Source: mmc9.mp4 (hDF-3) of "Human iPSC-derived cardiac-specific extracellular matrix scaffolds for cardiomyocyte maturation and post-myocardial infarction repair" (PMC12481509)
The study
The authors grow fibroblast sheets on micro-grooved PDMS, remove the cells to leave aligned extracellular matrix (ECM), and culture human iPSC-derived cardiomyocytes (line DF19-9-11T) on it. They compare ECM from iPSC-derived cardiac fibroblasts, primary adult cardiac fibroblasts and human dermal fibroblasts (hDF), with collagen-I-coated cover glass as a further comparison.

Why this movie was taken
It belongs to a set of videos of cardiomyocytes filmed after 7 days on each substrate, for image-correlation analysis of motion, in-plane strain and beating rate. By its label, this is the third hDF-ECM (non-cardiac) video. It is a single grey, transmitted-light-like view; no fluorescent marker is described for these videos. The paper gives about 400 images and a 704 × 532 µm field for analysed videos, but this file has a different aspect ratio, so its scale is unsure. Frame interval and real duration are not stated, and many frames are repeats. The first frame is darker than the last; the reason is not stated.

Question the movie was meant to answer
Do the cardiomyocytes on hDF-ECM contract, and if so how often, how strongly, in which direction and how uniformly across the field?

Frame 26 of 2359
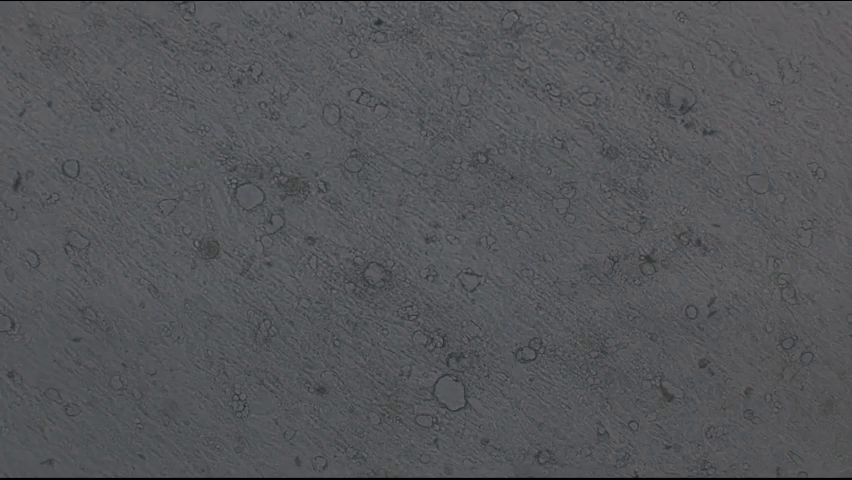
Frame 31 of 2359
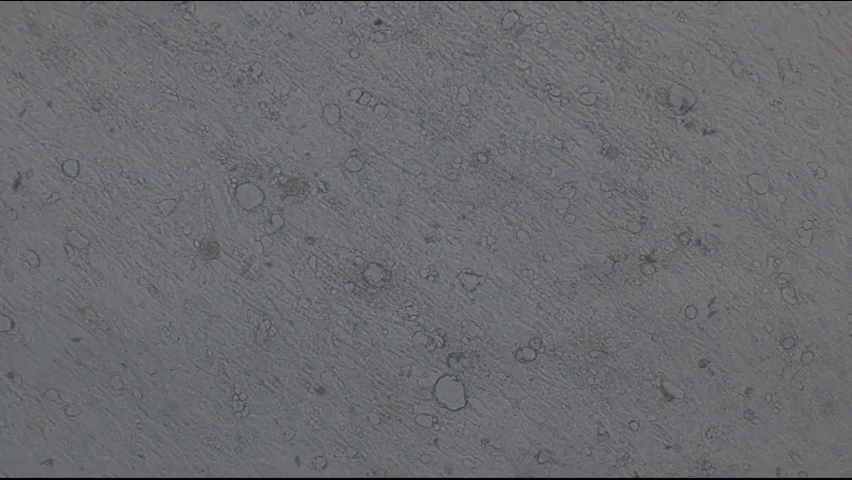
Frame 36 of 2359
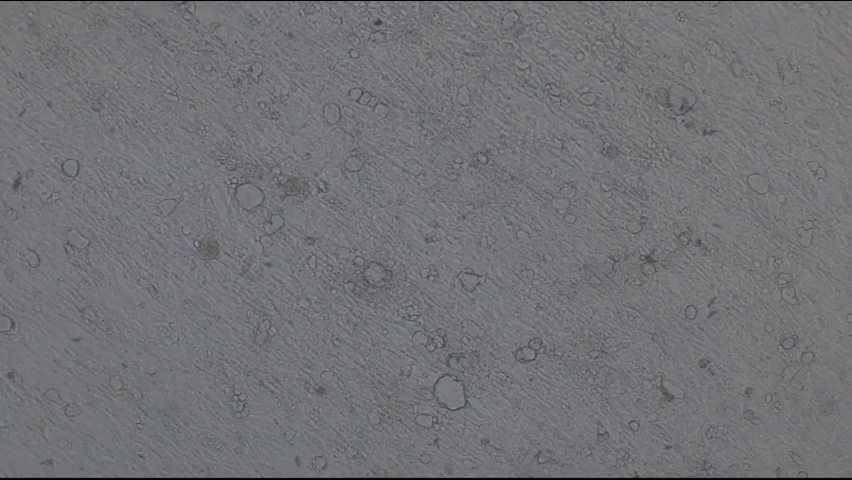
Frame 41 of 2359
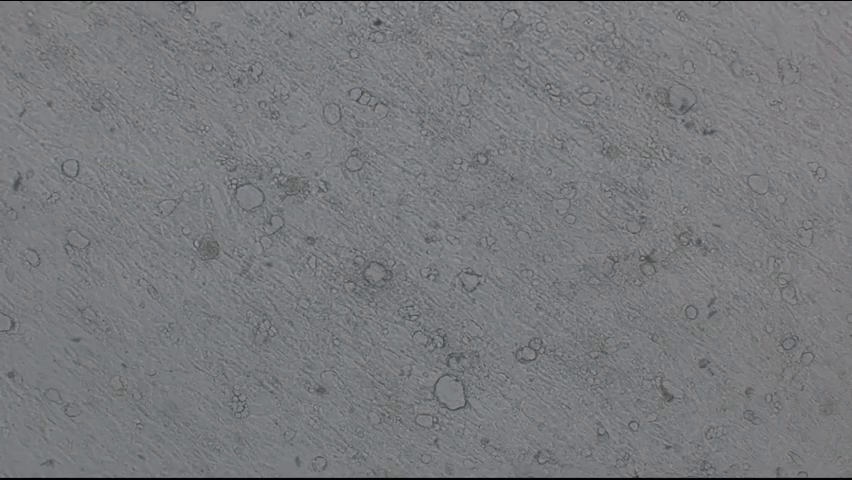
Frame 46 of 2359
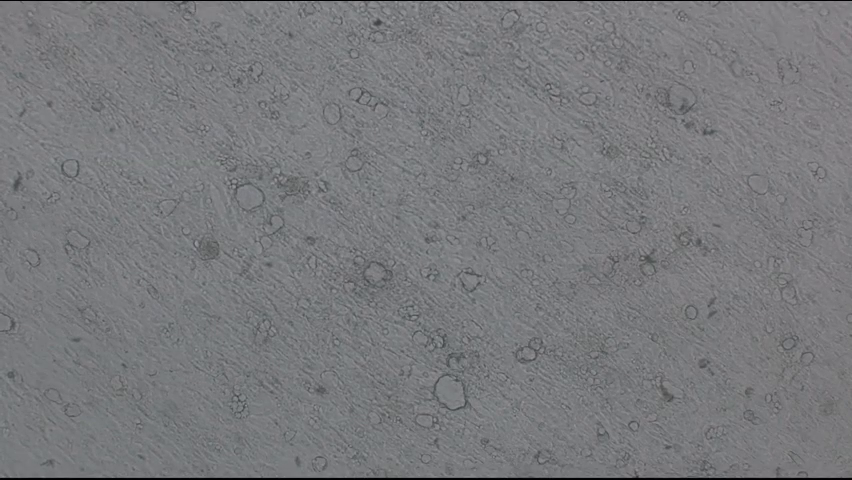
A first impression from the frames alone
A contractile focus squeezes the sheet across its visible alignment. According to the notes, the large outline and the granular-haloed ring move in opposite senses at each beat and return to their resting separation, mostly across the oblique texture, with displacement across about twice that along. Aligned cardiomyocytes are expected to shorten along their myofibrils. Three explanations differ: cells held isometric end to end while stronger strips squeeze weaker ones; myofibrils lying at an angle to the visible texture; or a second cell layer with another orientation over the matrix. The repeated pattern argues for a fixed structural cause.

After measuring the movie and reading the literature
Aligned heart cell sheet deforms mostly sideways
In three of four films of heart muscle cells on dermal matrix, each beat squeezes and stretches 100-pixel patches about twice as much across the visible grain as along it, but the fourth dermal film, one cardiac-matrix film and one collagen film do not show this, and the cause is untested.

First, what fails or is missing. The reader's squeeze between the two named landmarks is not there: they lie almost along the grain from each other and their distance does not change (0.04 px of 150). The cause cannot be tested without sarcomere staining, traction or depth. The pattern appears in 3 of 4 dermal-matrix films and in neither of the two other films measured; with one film per other substrate, no matrix effect can be claimed.

What is seen. In this film the outline and the ring move oppositely across the grain at 46 beats (-0.78 and +0.76 px) and return to rest. The strip between them shortens 0.95% across the grain and lengthens 0.2% along it, with shear and rotation of 0.3% each, alike in 12 sampled beats. So the test that would have refuted the reader, shortening along the texture once translation and rotation are removed, came out the other way for this strip. Over 55 discs, strain is 2.25 times larger across than along, and 13 of the 18 strongest-shortening discs shorten near perpendicular. Noise is a hundredth of the signal, and synthetic motion in either direction is recovered within 1%.

What speaks against a simple reading. Over all 55 discs shortening has no preferred axis (19 parallel, 13 oblique, 23 perpendicular): as many strips stretch as squeeze. The strip is not a special focus; 13 discs are squeezed harder. At fine scale the bias falls to about 1.3, so cells may still shorten along the grain locally. One landmark of seven moves mostly along it. hDF-4, which has faint texture, shows 0.79, hpsc-1 0.88 and collagen 0.93; hDF-1 shows 2.02 but beats irregularly, hDF-2 1.96.

Meaning. A held sheet whose parallel strips trade strain sideways fits best (about 45%): across-moving domains are longer along the grain. But straight uniaxial strips do not push sideways, so off-axis or transverse stress is needed, and myofibrils lying at an angle to the visible grain remain a close rival (about 30%). Curved bundles straightening is not significant here, though it is in hDF-2 and hpsc-1.

The source paper, in the passages and Figs 4 and 6 that I opened, gives scalar strain and rate without direction, and describes uniform beating in the anisotropic direction. At the 100-px scale, hDF-1, -2 and -3 do not fit that description. Nearest known work is tug-of-war between strong and weak cells on rigid substrates (PMC9299844). What is left is the across-grain direction in three films.

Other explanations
1) Working myofibrils at an angle to the visible grain, or a second layer: about 30%. Not separated from the favoured explanation by any test here. For: motion axis to grain is 79, 67, 65, 20 and 26° in the five textured films, not a fixed relation; Fig. 4 hDF-ECM shows some crossing filaments; the coarse spectral band has a second shoulder at 0-15° (0.118 against the peak 0.135 at 30-45°). Against: stained hDF sheets show mostly parallel sarcomeres and F-actin; finer spectral bands have one peak at 30-45°. 
2) Bowstring straightening of curved bundles: about 8%. Curvature vs across displacement: hDF-3 r=0.10 p=0.21, hDF-1 -0.02 p=0.68, hDF-4 -0.03 p=0.48; but hDF-2 0.18 p=0.013, and hpsc-1 0.20 p<0.01 without the bias; collagen-1 -0.07 p=0.04. 
3) Sideways bulging, thickening or focus change: about 10%. Out-of-plane motion is unmeasured. In the squeezed strip the along length grows only 0.2%, so area falls and some thickening or fluid shift is implied (inference). 
4) Vibration, stage motion, aperture problem, repeats: under 3%. Neighbours move oppositely, mean displacement is small, synthetic warps are recovered, motion axis differs between films.

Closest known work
Nearest: PMC9299844 (opened, passages), hiPSC-CM monolayers on rigid substrates, where stronger cells shorten and adjacent weaker ones are stretched (1D model). Same: strain traded between neighbours in a held sheet. Left as new: the direction, across the visible grain in 3 of 4 hDF films. 
PMC6895104 (opened, passages): DIC, compressive centre flanked by tensile regions with opposing shear; no alignment axis in what I read. 
PMC12141862 (opened, passages): aligned micropatterned hiPSC-CMs whose displacement follows the lanes, the opposite of hDF-1 to -3; strain heterogeneous. 
PMC6004416 (opened, passages): compares principal contraction angle with microthread axis, so off-axis contraction is already a measured quantity; its result values were not reached. 
PMC8496154 (opened, passages), PMC4437999 (opened, passages), PMC7511828 (opened, passages): no across-grain result seen. PMC10295015: abstract in search only. Seven searches; the in-vivo cross-fibre literature was searched once without a relevant hit.

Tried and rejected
Rejected: aperture bias, drift, vibration, window size and texture coherence as the cause; squeeze between the two named landmarks (distance constant); one sheet-wide focus (30 of 55 discs squeezed, 25 stretched). Not supported in this film: bowstring curvature (p=0.21), though it correlates in hDF-2 and hpsc-1. Undecided: a second texture orientation (coarse-band shoulder at 0-15°). Could not be run: sarcomere, traction, z-motion, stiffness, more films per substrate. Checks returned nothing and were rerun in parts. Physical scale and absolute time not used. The first version quoted 0.39 for the along autocorrelation at 90 px; the value is 0.44.

